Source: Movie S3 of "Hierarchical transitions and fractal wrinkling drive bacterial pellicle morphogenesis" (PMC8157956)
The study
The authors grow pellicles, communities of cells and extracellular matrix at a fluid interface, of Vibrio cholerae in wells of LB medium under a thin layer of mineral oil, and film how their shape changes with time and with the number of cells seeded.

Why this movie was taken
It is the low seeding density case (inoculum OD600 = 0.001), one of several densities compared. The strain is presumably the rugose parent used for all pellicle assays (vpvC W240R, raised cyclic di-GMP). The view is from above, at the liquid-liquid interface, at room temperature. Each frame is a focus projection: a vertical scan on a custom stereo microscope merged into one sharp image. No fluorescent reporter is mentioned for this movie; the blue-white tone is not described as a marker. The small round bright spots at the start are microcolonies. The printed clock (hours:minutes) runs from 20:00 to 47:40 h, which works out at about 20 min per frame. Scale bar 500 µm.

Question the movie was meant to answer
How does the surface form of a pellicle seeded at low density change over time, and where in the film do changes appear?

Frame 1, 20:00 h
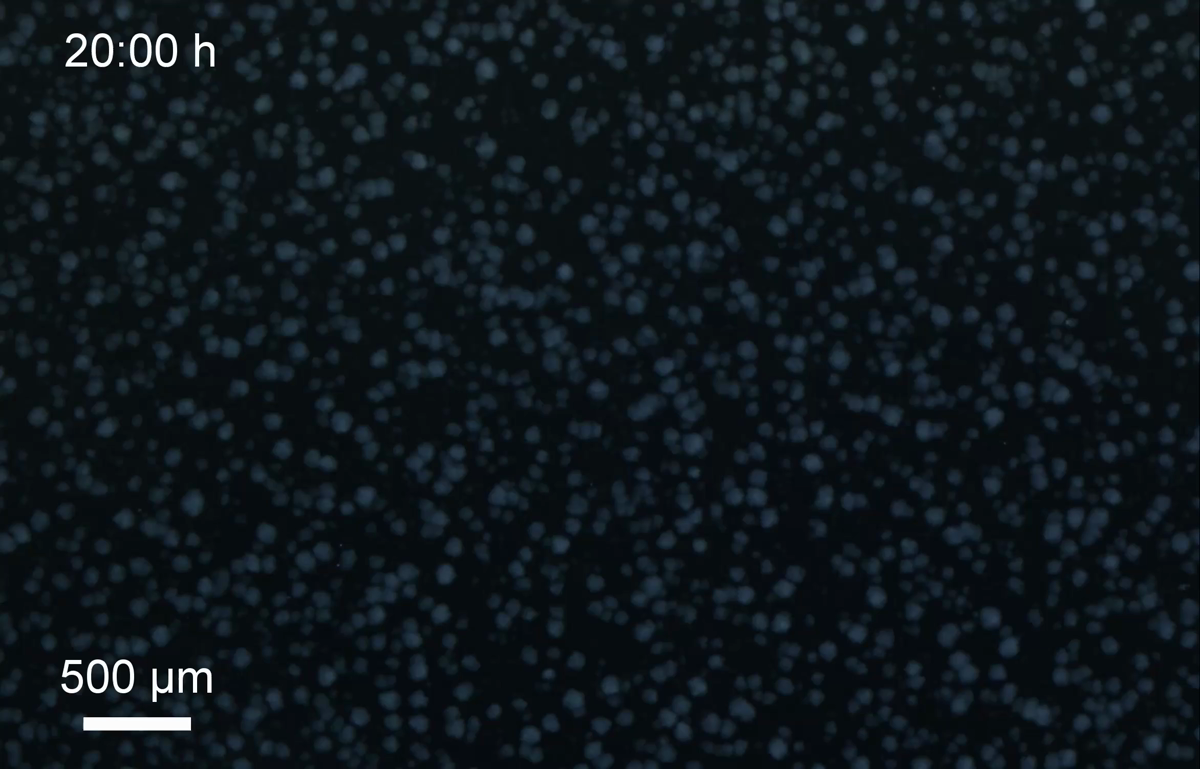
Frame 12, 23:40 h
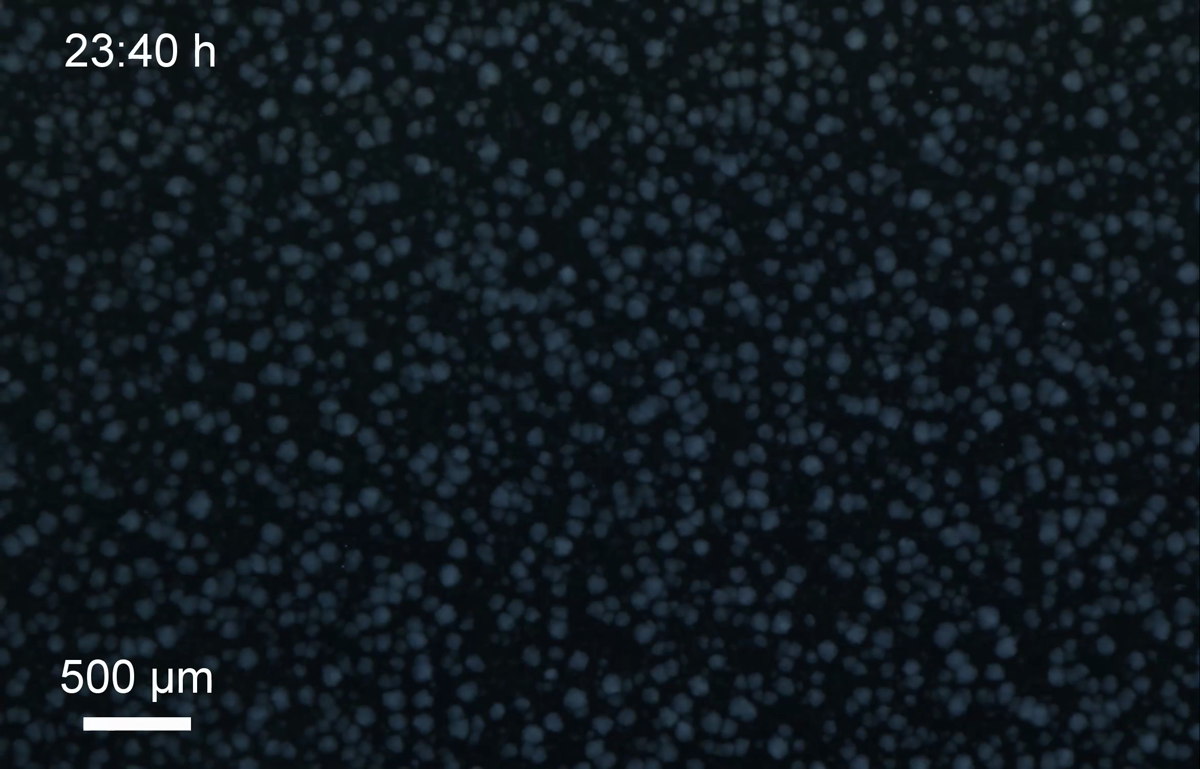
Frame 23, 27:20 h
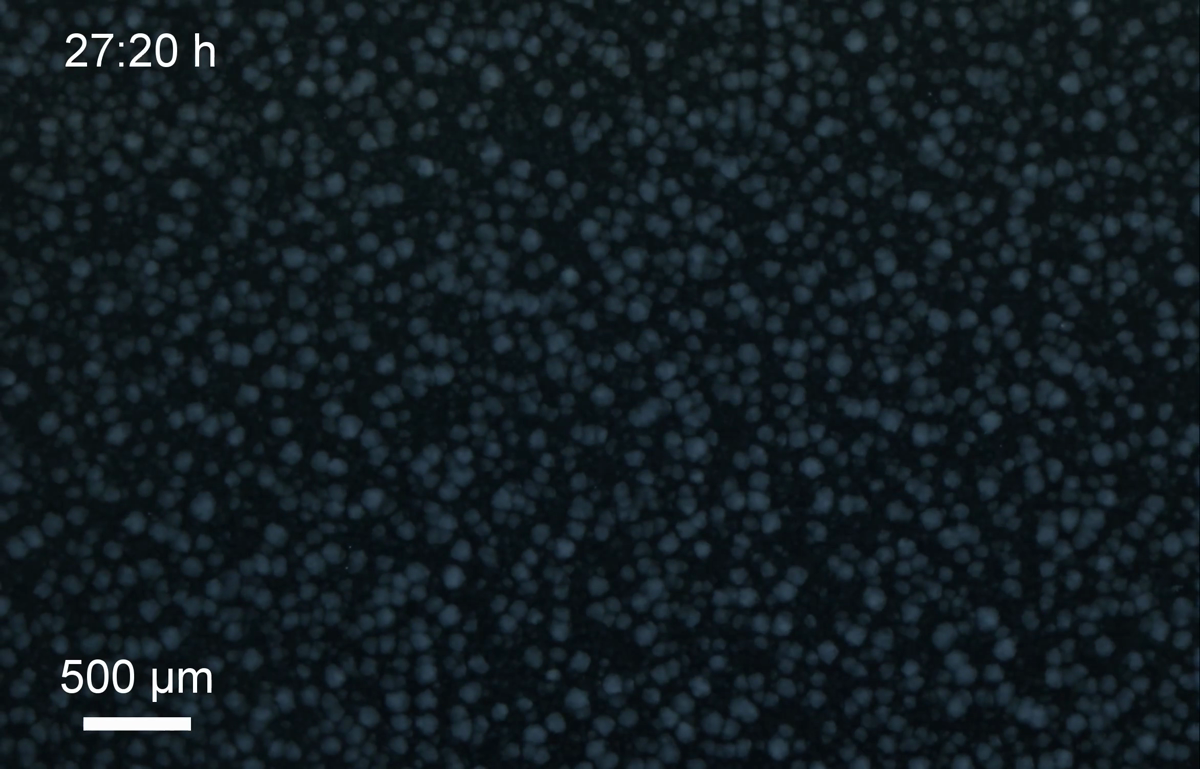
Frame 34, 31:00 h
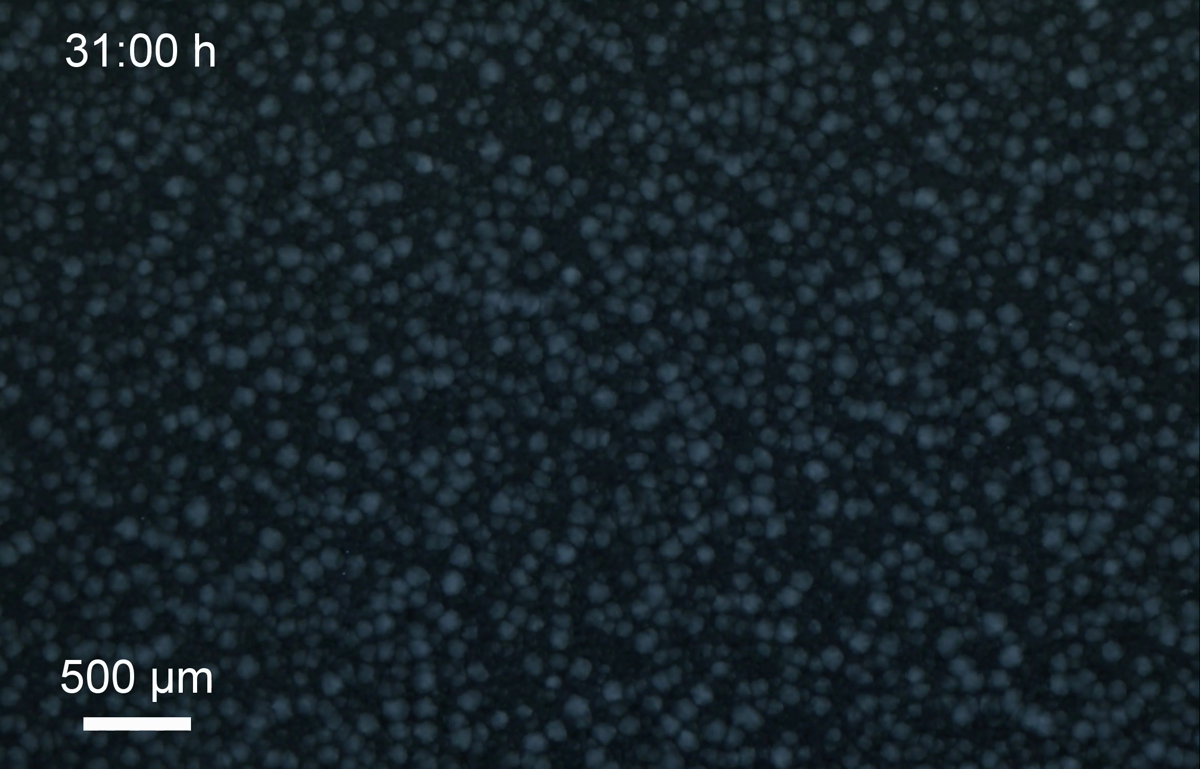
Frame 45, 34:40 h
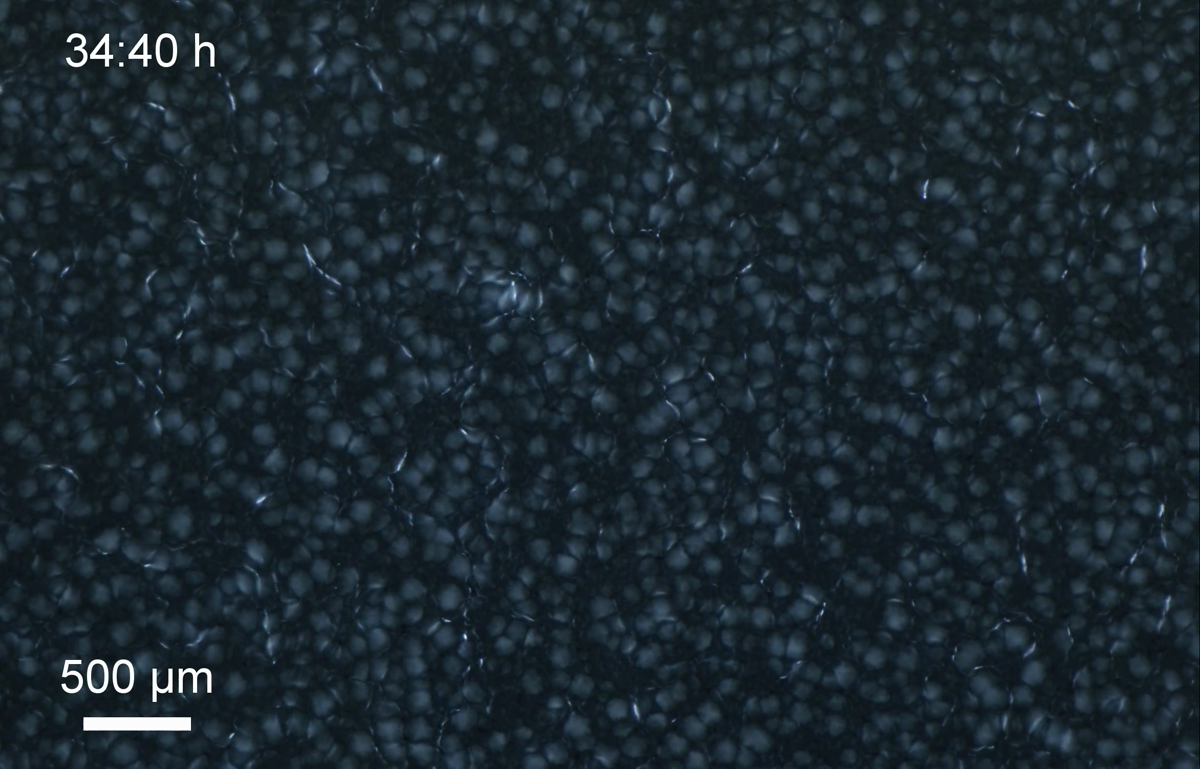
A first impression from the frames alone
A crease loop closes around a pre-existing tight cluster of microcolonies at onset and becomes a lobe. Seen: a compact, flower-like group of touching microcolonies is present here from 20:00 h and stays recognisable. At 34:40-35:00 h the scattered creases around it already make a dashed oval roughly 0.5 mm across. The same oval becomes the rim of the hooked lobe by 36:20-37:40 h. This lobe outline was therefore set within about 20-40 min of the main onset, hours before the general lobe stage near 40:40 h. Inference: touching colonies may act as a stiffer or faster-growing plate, so the weak film around them folds first. Seeding statistics at 20 h would then partly predict where lobes form. One case, matched by eye.

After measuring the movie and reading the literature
Early fold ring encloses a crowded colony patch
In one thinly seeded cholera-bacterium film, the first creases formed a half-millimetre ring around a tight group of colonies already present 15 hours earlier, and most of that ring became the edge of a raised lobe, but whether crowding decides where lobes form is not settled by this single film.

What cannot be claimed comes first. There is one film at this seeding density, so the link between crowding and lobes has no replicate, and no stiffness was measured. The tests I could run on that link disagree.

The event itself is real. I followed the film from the first creases back to 20:00 with optical flow (correlation 0.79 against 0.06 unaligned). All six marked colonies of a tight group stay inside the crease ring, about 540 µm across. Strong creases light 0 of 24 rim sectors at 32:40, 4 at 34:00, 16 at 34:40 and 18 at 35:00, with a nearly crease-free core. The outline is thus laid down in about an hour around onset, hours before mature lobes. One correction: only the upper and left ring becomes the lobe edge; the lower right opens and a neighbouring crease completes the hook.

The group is crowded: 40% core coverage at 20 h, 21% in the future crease band, 26% at random sites. That is near the 97th percentile for a site picked by eye; the whole loop is only at the 86th.

Does this hold for other rings? With the target removed, the core is more crowded than the rim in 8 of 12, 13 of 20 and 21 of 30 automatically ranked rings, with half expected; only the last is beyond chance. For lobes, 12 of 13 hand-traced outlines are relatively dense inside, but I drew them where colonies were visible. Their core-to-rim contrast is not significant (9 of 13 above the chance median, 1 of 13 beyond the 95th percentile). Strong-crease masks show nothing, expansion masks give the opposite sign, and whole-field correlations of ring score with coverage are negative in 15 of 15 settings. Movie S2 gave no support with a crude proxy.

The source paper already reports that founder-colony boundaries pin ridges in this mode and plots it in Fig. S6, apparently from this field. Fig. S2 shows colonies about twice as thick as the filling layer, and Fig. S3 gives well-wide averages. I also saw edge enrichment of new creases, at onset only. What remains new is the group scale: a ring around a group, and whether crowding predicts it. I found no paper testing this in a limited search; the nearest besides the source is blister placement by punched defects on agar.

My reading, as inference: creases pinned at colony edges joined around a suitable patch, with wider stress setting most of the lobe layout. Replicate wells or patterned seeding would decide it.

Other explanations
1. Crowding decides which patches are ringed (first reader). Test, target excluded, f46, pooled non-overlapping rings: core more crowded than rim in 8 of 12, 13 of 20 and 21 of 30 rings, about half expected; percentiles of the mean contrast 90, 82 and 97.5. Separate settings range from the 76th to 98th percentile, only 2 of 24 at or above the 95th, and are not independent. Hand-traced lobes: 12 of 13 have inside denser than their surroundings relative to chance median, 28.8% against 24.2%, z about 4. 
Against: core-minus-rim in those same lobes exceeds the chance median in 9 of 13 and the 95th percentile in 1 of 13, mean percentile 0.62 ± 0.08, not significant. The tracing may have followed visible colonies, and the density difference shrinks away from lobe edges (87th to 98th percentile). Strong-crease masks z 0.4 to 0.8; net-ridge masks about 0; expansion masks z -2.2 to -2.6, opposite sign. Across the whole field, ring score correlates negatively with disc coverage in 15 of 15 settings and with core-minus-rim in 11 of 15, mostly within chance. About 20%.
2. Stiff or fast-growing plate as mechanism. For: Fig. S2d puts founder colonies at about 37 µm and the filling layer at about 18 µm at 30 h, so colonies should be stiffer (inference). Local expansion from f1 to f46 rises with coverage (r 0.29 at the finest scale) but falls to 0.06 at the coarsest, and traced lobes did not expand more beforehand (r about -0.1). Not tested directly. Part of the 20% above.
3. Chance match picked by eye. For: one chosen site at the 97th percentile and only the 86th for the whole loop. Against: the weak trend in other rings. About 20%.
4. Optical artefact. Colony edges mimic ridges: 84% of ridge pixels lie on colonies at f41, before creasing. The ring itself is absent at f39 and appears in place. Under 3% for the ring.

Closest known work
PMC8157956 (opened; source paper, nearest): the same film type, creases pinned at single-colony boundaries, microstructure memory. Left as new: the observation that one early crease ring encloses a tracked group of colonies, and the group-scale question, which my tests do not settle.
PMC6453567 (opened, passages): V. cholerae biofilms on agar, punched defects fix blister positions and colliding films buckle at the front. Same idea of imposed heterogeneity; differs in solid substrate and artificial defects, and its model neglects small internal heterogeneity.
PMC9561665 (opened, passages): V. cholerae pellicles, founder microcolonies, nucleating detachment sites in matrix mutants; no density map against folds in the passages returned.
PMC4355740 (not opened, search result only): wrinkle placement in non-living thin films.

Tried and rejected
Raw crease maps against colonies (z up to 10): colony edges count as ridges before any crease exists. Closed-region finder: found no loops. Hand-traced lobes: suggestive only, tracing not blind to colonies. Late brightness masks (z 3 to 7): colonies are bright, so circular. Net-ridge masks (z near 0): biased against colonies; replaced by strong-crease masks, which were also near 0 but overlap the traced lobes poorly (0.25 to 0.31). Expansion masks overlap better (about 0.5) and gave the opposite sign. A check returned nothing; rerun as a check. S2 tested with a brightness proxy only.

